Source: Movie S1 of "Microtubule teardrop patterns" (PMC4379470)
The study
The authors polymerise tubulin purified from porcine brain, with no motor proteins and with microtubule-associated proteins removed. They ask how the stiffness of microtubules affects their arrangement when liquid flow acts on them. There are no cells.

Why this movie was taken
It follows microtubule bundles in the earlier of two filmed time windows, 5–6 min after a coverglass was lowered onto a droplet on a glass slide. This spreads the liquid into a layer about 5 µm thick and sets up flow. Grey signal is rhodamine-labelled tubulin (0.5% of the tubulin), seen by fluorescence microscopy at about 25°C; brighter means more microtubules. Tubulin is probably about 400 µM, though this is not stated for this movie. Single panel, no printed clock or scale bar. Playback is 10 times actual speed. The supplement gives an 800 µm square field, but the file is 320 by 240 pixels, so the exact scale is uncertain.

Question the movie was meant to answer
How do the shape, position and arrangement of the microtubule bundles change, if at all, during this minute of flow?

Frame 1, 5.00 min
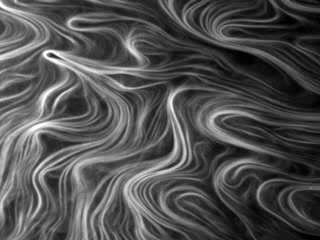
The system is purified brain tubulin assembling into microtubules, hollow polymers of αβ-tubulin dimers whose growth normally depends on GTP. With motors absent and MAPs removed, nothing here can actively slide the filaments or crosslink them in the usual way. Bundling therefore probably reflects crowding and steric alignment at high tubulin concentration. Single microtubules are known from other work to be very stiff, with thermal persistence lengths around millimetres, so sharp bends require an external load or a build-up from many short, offset filaments. The experiment asks how flow in a layer about 5 µm thick arranges such stiff polymers.

Five minutes after the coverglass was lowered, tubulin has already assembled into a dense, locally aligned network: neighbouring rhodamine-labelled bundles run parallel over long distances, as in a nematic liquid crystal. The bundles are strongly curved, doubling back in hairpins and nested loops, converging into bright, crowded strands and leaving gaps poor in polymer. Such folds suggest that uneven flow or compression has bent the bundles, although buckling during continued growth could contribute. A single frame records shape, not motion, so it cannot show whether flow is still carrying the bundles, or whether they are straightening or folding further.

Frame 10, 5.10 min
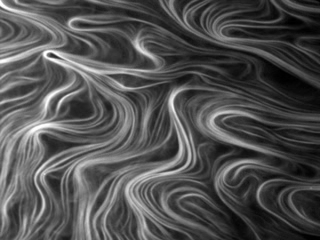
Flow is still carrying the bundles, but unevenly: over about six seconds some stretches drift steadily in the same direction while other points hold still. The tight hairpin beside the large curved band, the bright convergence below it and the apex of the long S-shaped bundle barely move. Between or beside them, the curved band and the middle of the S-shaped bundle bow downstream by about 1.5%, and the nested loops upstream of the hairpin and the short bright fold advance further, by roughly 3–5% of the field width. The fastest material is in the sparse region downstream, where a slight bend is carried about 8% and folds into a hook.

This pattern suggests that liquid drags on bundles held locally, probably by adhesion to the glass or by entanglement, so the freer segments bend between the holding points. Such broad sideways shifts are hard to explain by tubulin addition at microtubule ends, which elsewhere proceeds at micrometres per minute. Neighbours mostly stay parallel as they move, consistent with steric coupling, so each bundle probably bends along with its neighbours.

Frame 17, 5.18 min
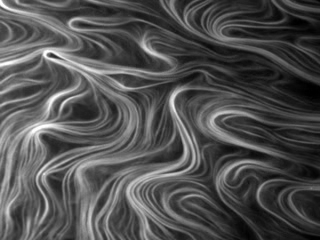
The flow keeps loading the network in the same pattern, so bending builds up between holding points. Speed differs sharply between neighbouring bundles: over about five seconds the hook in the sparse region is swept about 9% of the field width, the nested loops upstream of the hairpin about 5%, and the large curved band and the middle of the S-shaped bundle only 1–2%. The lower bend of the short bright fold outruns its upper end, drawing the fold out downstream. The tight hairpin, the bright convergence and the S-shaped bundle's apex still hold, as does a sharp corner between hairpin and apex, supporting local anchoring. Just above that apex, a slight bend already present in the moving bundles sharpens into a kink. It lies where the fast stream passes the held apex, so uneven drag or compression against slower neighbours could sharpen it.

Microtubules barely stretch, so a bowing segment must gain length by drawing in slack or by short filaments sliding past each other; the movie cannot separate these. The loops on the downstream side hardly move, through either firmer attachment or weaker local flow.

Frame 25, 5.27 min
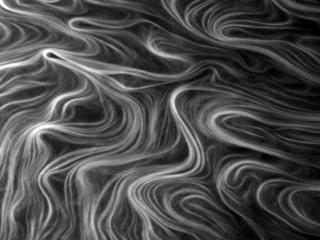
The flow keeps folding the bundles at a roughly steady pace, and the tight hairpin now catches bundles that drift into it, which strengthens the case for local anchoring. The lower arms of the nested loops, which ran clear of the hairpin at first, have come up against its upstream side and begin to bend around it, while the hairpin itself does not shift. Other turns that point upstream, such as the S-shaped bundle's apex and the loops on the downstream side, also stay put, whereas bends that bulge downstream keep advancing. This is what flexible strands draped over fixed points would do, so attachment probably explains the still downstream loops better than weak flow alone. Evenly labelled bundles could still be slipping lengthwise around those turns unseen.

Over about five seconds the nested loops and the lower bend of the short bright fold each advance about 5% of the field width, and the S-shaped bundle's middle and the curved band about 1.5%. The fold's upper end lags, so its bundles lengthen and swing toward the flow direction. The kink above the S-shaped apex sharpens into a cusp while drifting downstream, so it is not itself anchored; uneven drag or compression among moving bundles probably sharpens it.

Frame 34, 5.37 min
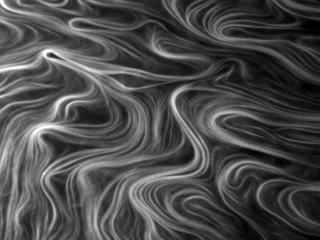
The flow now shears bundles between a moving stream and a held layer, tipping the kink above the S-shaped bundle's apex into a slanted zigzag. Over about six seconds the kink's tip travels about 6% of the field width while its lower limb lags near the pinned apex bundles, and the strand above arches into a further bend. This favours uneven drag over simple compression as the source of the kink, although compression could still contribute.

The nested loops and the lower bend of the short bright fold keep pace with the tip (5–6%), whereas the fold's upper end manages only 1–2%, so its lower arm keeps lengthening. The curved band and the S-shaped bundle's middle bow about 2% further. The hairpin, bright convergence and downstream loops still hold. Neither straightening nor release is visible, so elastic recoil has not yet overcome drag; sliding between short filaments may be relieving some of the bending stress.

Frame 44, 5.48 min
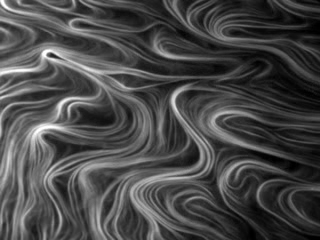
Flow keeps stretching the network between its held points, and more bundles become draped over one of them. The strands that reached the tight hairpin now wrap closely around its upstream side, thickening that turn while its position stays fixed. Bundles that were moving freely bend only where they meet the hairpin, which favours a local obstacle or attachment there over weak flow.

Below the bright convergence, bundles that turn a sharp corner keep creeping downstream, by about 1% of the field width, without a pause or a jump. A bright speck near this corner does not move with them: first an inner strand and then the outer strand has passed over it, and it dims as the outer strand moves off. The speck probably sits on the glass, and it is not what holds the corner. No bundle is seen to let go.

Shear draws the zigzag above the S-shaped apex into a narrow, slanted fold: its leading arch advances about 8–9%, outrunning its lower limb. The short fold's lower bend moves about as far, while its upper end barely shifts, so its arms become longer and more aligned with the flow. The nested loops advance about 6%, the curved band and S-shaped middle only 1–2%. The S-shaped apex and downstream loops still hold.

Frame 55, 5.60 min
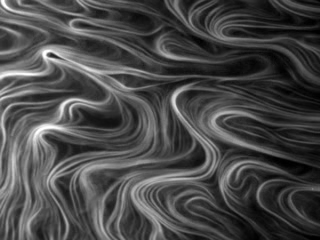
Shear has now drawn out the zigzag above the S-shaped bundle's apex, and the short bright fold has advanced into its place. Over about seven seconds the zigzag's leading arch moves on, thins and merges into strands running downstream. Behind it the fold's lower bend travels about 9% of the field width, so a polymer-poor pocket that lay inside the fold becomes longer: the fold's drawn-out lower arm forms its upper wall, the strands beside the held S-shaped apex form its lower wall, and the moving bend closes its rounded end. The fold's upstream end creeps only about 1%. Uneven drag thus first created the kink and then pulled it out, and it draws out the fold in the same way; stiff filaments should favour this because alignment removes tight bends.

Where bundles are held, folding continues. Between the tight hairpin and the bright convergence, a tapering finger of bundles moves downstream by about 2–3%, while the curved band and S-shaped middle bow roughly 2% further. The S-shaped middle has almost closed the gap to the curled loop downstream, so it will have less room to bow. Hairpin, convergence, S-shaped apex and downstream loops still hold.

The corner below the convergence creeps about another 1% and remains tightly bent, more slowly than the bundles upstream of it, probably restrained by its neighbours or by friction with the glass.

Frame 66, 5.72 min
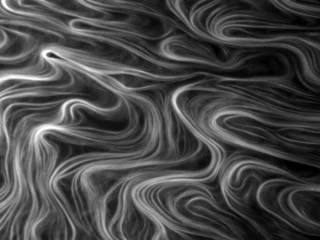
Flow keeps pulling the bundles out downstream, but the strands it has just aligned are starting to buckle again. Over about seven seconds the rounded end of the polymer-poor pocket advances about 6% of the field width, and a shallow sag in the pocket's upper wall, the lower arm of the short bright fold, deepens into a clear kink. Alignment along the flow is therefore not a stable end state here. Uneven drag probably compresses the strand lengthwise where faster material runs into slower material, and stiff filaments under compression buckle sideways. Steric pushing from neighbours could contribute.

The middle of the S-shaped bundle, bowing about 2% further, has reached the curled loop downstream and lies against its outer strands. One moving bundle is now confined by a held one, and its turn narrows between the two downstream loops.

Between the hairpin and the bright convergence, bends that bulge downstream travel about 3%, while the small hooked fold beside them barely moves, so its trailing arm lengthens. The nested loops upstream of the hairpin carry on at less than half their initial speed, perhaps because draped bundles now crowd the passage beside the hairpin. Hairpin, convergence, S-shaped apex and downstream loops still hold, and the corner below the convergence creeps by less than 1%.

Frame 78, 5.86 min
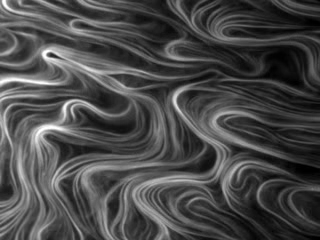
Flow turns the new buckle in the pocket's upper wall into an overhanging hook, so the strand that shear had aligned is folding again. Over about eight seconds the kink deepens and travels 9–10% of the field width, while the upstream end of the short bright fold moves only 1–2% and the band beyond the pocket a few per cent. Bundles behind the kink are therefore being drawn out as those ahead of it are crowded, which supports lengthwise compression where fast material meets slow. A second, smaller kink sharpens in the strand just above the S-shaped apex and drifts 3–4%, so buckling is not confined to one spot.

The bends between hairpin and convergence advance about 3%, and the curved band and S-shaped middle about 1.5%. The S-shaped middle is squeezed into the neck between the two held downstream loops, where its strands run close together and parallel to the curled loop's flank, as steric crowding would produce. The hairpin, convergence, S-shaped apex and downstream loops still hold, and the corner below the convergence creeps 1% or less. Anchored turns and moving bends thus persist together. The network as a whole is slowly turning towards the flow direction, but it does not relax into uniform alignment.

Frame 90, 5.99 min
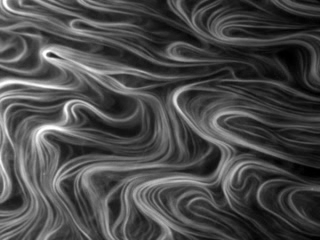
Flow is now pulling out the buckle it made in the pocket's upper wall, so strands in the fast stream seem to pass through cycles of alignment, buckling and unfolding. Over about eight seconds the hook travels 9–10% of the field width, and its overhang thins into slanted, diverging strands. Dimming could also mean that some bundles left focus. The band beyond moves only about 1%, so the polymer-poor gap narrows, which fits continued crowding of fast material against slow.

The smaller kink above the S-shaped apex takes the opposite course, drifting about 4% and sharpening into a stepped fold, probably still under lengthwise compression.

Bends between hairpin and convergence advance about 2%, the curved band about 1% and the S-shaped middle, still pressed against the curled loop, about 1.5%. A bundle bulging downstream enters from the upstream edge, so the flow still delivers folded material. The hairpin, convergence, S-shaped apex and the fronts of the downstream loops have held throughout.

Over the whole minute the bundles have turned towards the flow: their mean alignment with it, on a scale from 0 for none to 1 for complete, rose steadily from about 0.23 to 0.42, while neighbours stayed as parallel to each other as before. Drag therefore rotates bundles together, but neither it nor bending stiffness has straightened the network.

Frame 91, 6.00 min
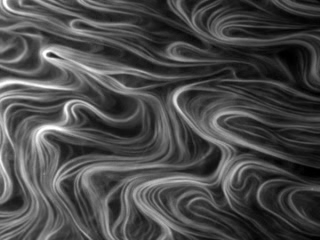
The network does not visibly reorganise in this interval of roughly two-thirds of a second, which is too short for the slow folding seen earlier to add much. The remains of the hook in the pocket's upper wall shift downstream by about half a per cent of the field width, slightly less than their earlier speed predicts. Flow therefore probably still carries the fast stream as the filmed minute ends, although so small a step is weak evidence alone.

The hairpin, the bright convergence, the S-shaped apex and the corner below the convergence keep their positions and curvature, and no bundle snaps straight. The bends thus persist while drag and local attachment probably continue to load them. The network ends the window still folded, with some bundles held and others moving. Without seeing the flow stop, the movie cannot show how much of this curvature is stored elastic bending and how much has been made permanent by sliding or continued assembly.

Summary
Purified tubulin forms stiff microtubules that crowd into nematic-like bundles. With motors absent, liquid drag is the probable mover. At 5.00 min the bundles are already folded into hairpins and loops. Through 6.00 min the tight hairpin, bright convergence, S-shaped apex and the fronts of the downstream loops shift by only about 1% of the field width, while bends bulging downstream keep advancing. The curved band travels about 11–12% and the S-shaped middle about 14%, so the bundles behave like strands draped over local attachments or entanglements. From about 5.10 to 5.48 min, bundles drifting into the tight hairpin wrap around it, which is the clearest sign of a fixed point. The authors' supplement also describes some microtubules in these movies as fixed on the glass.

Faster material elsewhere is reshaped more strongly. The nested loops upstream of the hairpin are pulled into flow-aligned strands by 5.86 min. Above the S-shaped apex, a slight bend present at the start sharpens by 5.27 min, folds by 5.48 and is largely pulled out by 5.60. The short bright fold advances into its place; its lower arm buckles by 5.72, hooks by 5.86 and opens by 5.99. The corner below the convergence creeps about 6–7% overall without any jump. The fast stream slows, from up to 2% of the field width per second before 5.27 min to about 1.2% after 5.72, although bundles near the upstream lower edge speed up. The drive is therefore redistributed, not simply fading everywhere.

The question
The bundles change shape, position and local arrangement but do not straighten into one uniform alignment. Bulging bends advance, folds lengthen and some freer loops align, while held turns persist. Mean alignment with the flow rises steadily from about 0.23 to 0.42 on a scale where 1 is complete, and neighbours stay equally parallel throughout, so bundles rotate together. Comparing 5.00, 5.27, 5.48, 5.86 and 6.00 min shows this clearly, and 5.60–5.99 min shows renewed buckling and unfolding.

The movie therefore answers the descriptive question clearly, but the role of stiffness only partly. Stiffness is not varied, liquid flow and attachment are not measured, and the flow is not seen to stop. Persistent bends show only that elastic recoil does not visibly win during this minute.

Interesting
The short fold's upstream end becomes a rounded hairpin and slows from about 6% of the field width between 5.00 and 5.27 min to 1% or less between 5.86 and 6.00. The slowing is uneven, with a little renewed creep from 5.60 to 5.86, while neighbouring strands still stream past several times faster. A new attachment or entanglement may be capturing it, although slower local flow could contribute. I am moderately sure of capture. TIRF imaging, tracer beads and passivated glass would test it.

Strands in the fast stream align, then buckle again. I am fairly sure of this sequence, less sure that lengthwise compression causes it. Bead velocimetry could show whether flow converges there, and microtubules of different stiffness could show whether fold width changes.

The curved band bows far between held regions without visible breaks. Short microtubules may slide within bundles, or slack may be drawn in from elsewhere. I cannot choose between these from evenly labelled polymer. Photobleached stripes or sparse speckles would separate them: sliding would spread marks apart, whereas slack would carry them along together.

